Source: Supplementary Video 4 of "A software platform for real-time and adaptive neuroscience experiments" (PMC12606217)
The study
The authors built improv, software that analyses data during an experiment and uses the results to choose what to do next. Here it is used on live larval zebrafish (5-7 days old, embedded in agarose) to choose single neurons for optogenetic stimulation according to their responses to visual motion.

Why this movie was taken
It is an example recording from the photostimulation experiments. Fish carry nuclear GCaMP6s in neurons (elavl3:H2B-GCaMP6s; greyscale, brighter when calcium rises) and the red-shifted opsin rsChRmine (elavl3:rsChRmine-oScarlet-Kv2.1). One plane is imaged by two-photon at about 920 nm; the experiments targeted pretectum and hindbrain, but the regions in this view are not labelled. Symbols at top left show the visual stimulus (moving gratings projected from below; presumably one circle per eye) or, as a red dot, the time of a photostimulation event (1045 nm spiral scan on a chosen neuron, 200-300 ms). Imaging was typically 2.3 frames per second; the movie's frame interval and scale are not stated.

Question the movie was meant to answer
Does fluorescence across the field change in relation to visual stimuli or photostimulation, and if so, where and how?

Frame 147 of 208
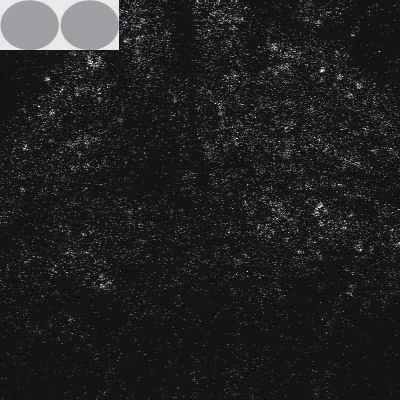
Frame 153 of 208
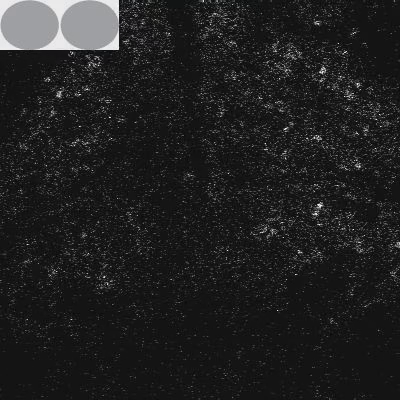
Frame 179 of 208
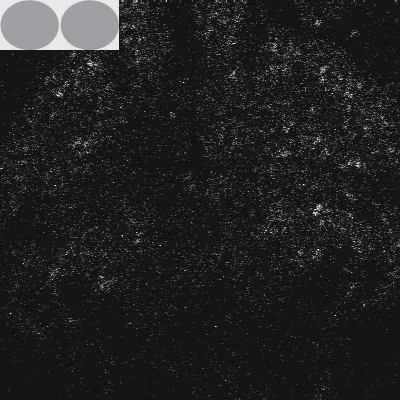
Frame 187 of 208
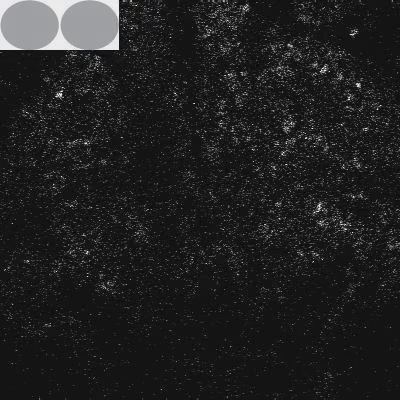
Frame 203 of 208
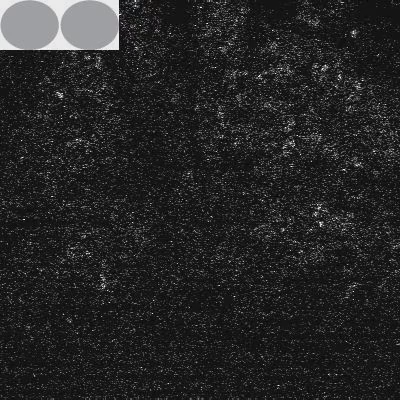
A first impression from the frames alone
Possible see-saw between the two hemispheres around photostimulation. Seen: before the third and fourth pulses the anterior-lateral chain is relatively distinct and the opposite patch low (137, 166). After these pulses the patch rises and parts of the chain dim (147-148, 178-179). After the fifth pulse nuclei of the chain rise and the patch does not (205-208). Inference: this reciprocity would suit mutual inhibition between lateralised populations, so a pulse could tip the balance to either side. The dimming is small, and slow focus drift or gaps between trials could mimic it.

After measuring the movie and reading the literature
Photostimulation brightens one brain side, dims other's edge
In one larval zebrafish, four of five light pulses were each followed by brightening of cells on the left of the image and a slight average dimming of a row of cells at the front right; the fifth gave a different pattern, which fits a different target cell better than a brain see-saw, though movement of the fish is not ruled out for the dimming.

What could not be tested comes first: the movie gives no target positions, depth marker, sham pulse or behaviour, so every cause below is inferred. One fish, one plane, five pulses.

The reader saw a right anterior-lateral chain and a left anterior patch change in opposite directions. With pulses timed by the field-wide flashes, which come 10-14 frames after red-dot onset, the group means do move oppositely at 5 of 5 pulses: the chain falls 9-13% after pulses 1-4 and rises 12% after pulse 5. All five exceed 60 pulse-free pseudo-events. Pulses 1 and 2, which the reader did not use, agree with 3 and 4.

It is a group effect. Nine of 24 chain nuclei fall at all four pulses and 19 of 68 left anterior nuclei rise at all four, but only 3 of 17 in the patch; with pulses as the unit, two falling and five rising nuclei survive correction. The patch leans on one nucleus, and other compact groups fall too.

A see-saw should show outside pulses. It does not: partial correlations have mixed sign and both groups rise in the first visual clip. Over pulses 1-4 their sizes are uncorrelated; the -0.91 over five rests on pulse 5.

I favour a change of target. Pulse 5's map is as reliable as the others yet unrelated to them; flash brightness falls over pulses 1-4 and jumps at pulse 5, as a fading spot then a fresh one would; improv changes targets after 3-5 repeats. Against this, the nuclei that rise at pulses 1-4 still rise on average at pulse 5 (+2.8), so some response is common to all pulses.

The left rise looks like calcium, declining over many frames. The dip is less secure. It is quick, and a blur term has opposite signs on the two sides, as a tilt would give. In-plane shift is 0.3 px or less and non-neuronal outlines do not change consistently, but depth movement remains possible, as does a visual or motor response to the pulse.

The paper reports target-selective activation and some neurons that stop responding, but Fig. 6 plots averages, evoked responders, example traces and peaks, not sided dips; Supplementary Figs. 6 and 9 show timing and alignment. The nearest published case is opposed left-right hindbrain clusters. What is left as new is a repeatable small dip opposite a larger rise, cause unknown.

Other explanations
1. Mutual inhibition tipping to either side (the reader's; about 8%). For: opposite group signs at 5 of 5 pulses; r=-0.91. Against: r=-0.14 over pulses 1-4, so the five-pulse value is pulse 5. Pulse-free frames, common brightness removed: 0.16, -0.34, -0.07, -0.43, 0.29 (negative in 3 of 5 clips, none strong); visual clips +0.85 and -0.05. The reader's first refuting condition is met outside pulses.

2. Pulse-evoked tilt or z-movement with slow relaxation causing the dip (about 30%). For: a fitted blur term is positive in the chain region at 4 of 4 pulses (0.19 to 0.35) and negative on the left at 4 of 4 (-0.06 to -0.40), as a tilt would give, though dimming and brightening nuclei give it too. Pre/post correlation is below pre/pre at 5 of 5 pulses in all three regions. Space between chain nuclei does not dim (+0.2 to +1.2), and space between patch nuclei brightens (+2.1 to +2.8). The dip is fast and recovers slowly. Against: local in-plane shift 0.3 px or less; shift plus blur explain 4% or less of local change; three non-neuronal outline bands change without consistent sign or side, -0.5 to +0.9 at pulses 1-4 (a weak test, as upright outlines can be insensitive to depth). Bright chain nuclei lose 11% and equally bright other right anterior nuclei 1% on average, but that average mixes 11 consistent fallers with 9 risers.

3. Visual or motor response to the pulse (about 13%). For: lateralised, some nuclei respond at every pulse. Against: r with visual maps only 0.09 and 0.24. Not excluded.

4. Noise, scaling, flash offset, drift (under 5%). Against: a check pseudo-events and leave-one-out; opposite signs in the same image rows. Chain nuclei ramp up before pulses 1-4 (0.17-0.34 per frame), so the post-pulse drop reverses a trend.

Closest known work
Nearest, opened: PMC4841782 (read in passages). ARTR: antiphasic left/right hindbrain clusters, suggestive mutual inhibition, elavl3 H2B-GCaMP6f with a red opsin, 15-20 neurons stimulated at 1050 nm to bias turning. Same: lateral opposition, similar method. Differs: rhombomeres 2-3 and ongoing antiphase, which I do not find here.
PMC12606217 (opened, source): same experiment; target-selective activation and neurons that stop responding; no sidedness.
PMC5608914 (opened in passages): self-oscillating left/right hindbrain population, optogenetically evoked saccades; differs in being spontaneous, period about 20 s.
PMC8334359 (opened in passages): review; pretectal suppression in rotation attributed to input from the opposite eye, with commissures linking the two pretecta; visual, not photostimulated.
Abstract only: PMC5524645 (Optobow, excitatory partners of single stimulated cells), PMC6783268 (single pretectal neurons evoke hunting).
Left as new: only a repeatable dip in a right anterior-lateral group, opposite a left-side rise, at 4 of 5 pulses in one fish; the mechanism is untested.

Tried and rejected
Red dot as pulse time: rejected, flash 10-14 frames later. Cross-clip comparison: rejected, splices. General anticorrelation of the groups: not found. Shift or blur alone: 4% or less of local variance. Pulse 5 differing only because it has three frames: rejected by reliability 0.67. Outline bands as a tilt test: no consistent change, weak. Plane-change template: r -0.15 to -0.43 with pulse maps, inconclusive since it mixes activity. Dip timing within flash frames: uncertain, strong flashes cannot be corrected. Other chain outlines (20 and 36 nuclei): same signs at 5 of 5 pulses. Matching Fig. 6e to the movie: not achieved.

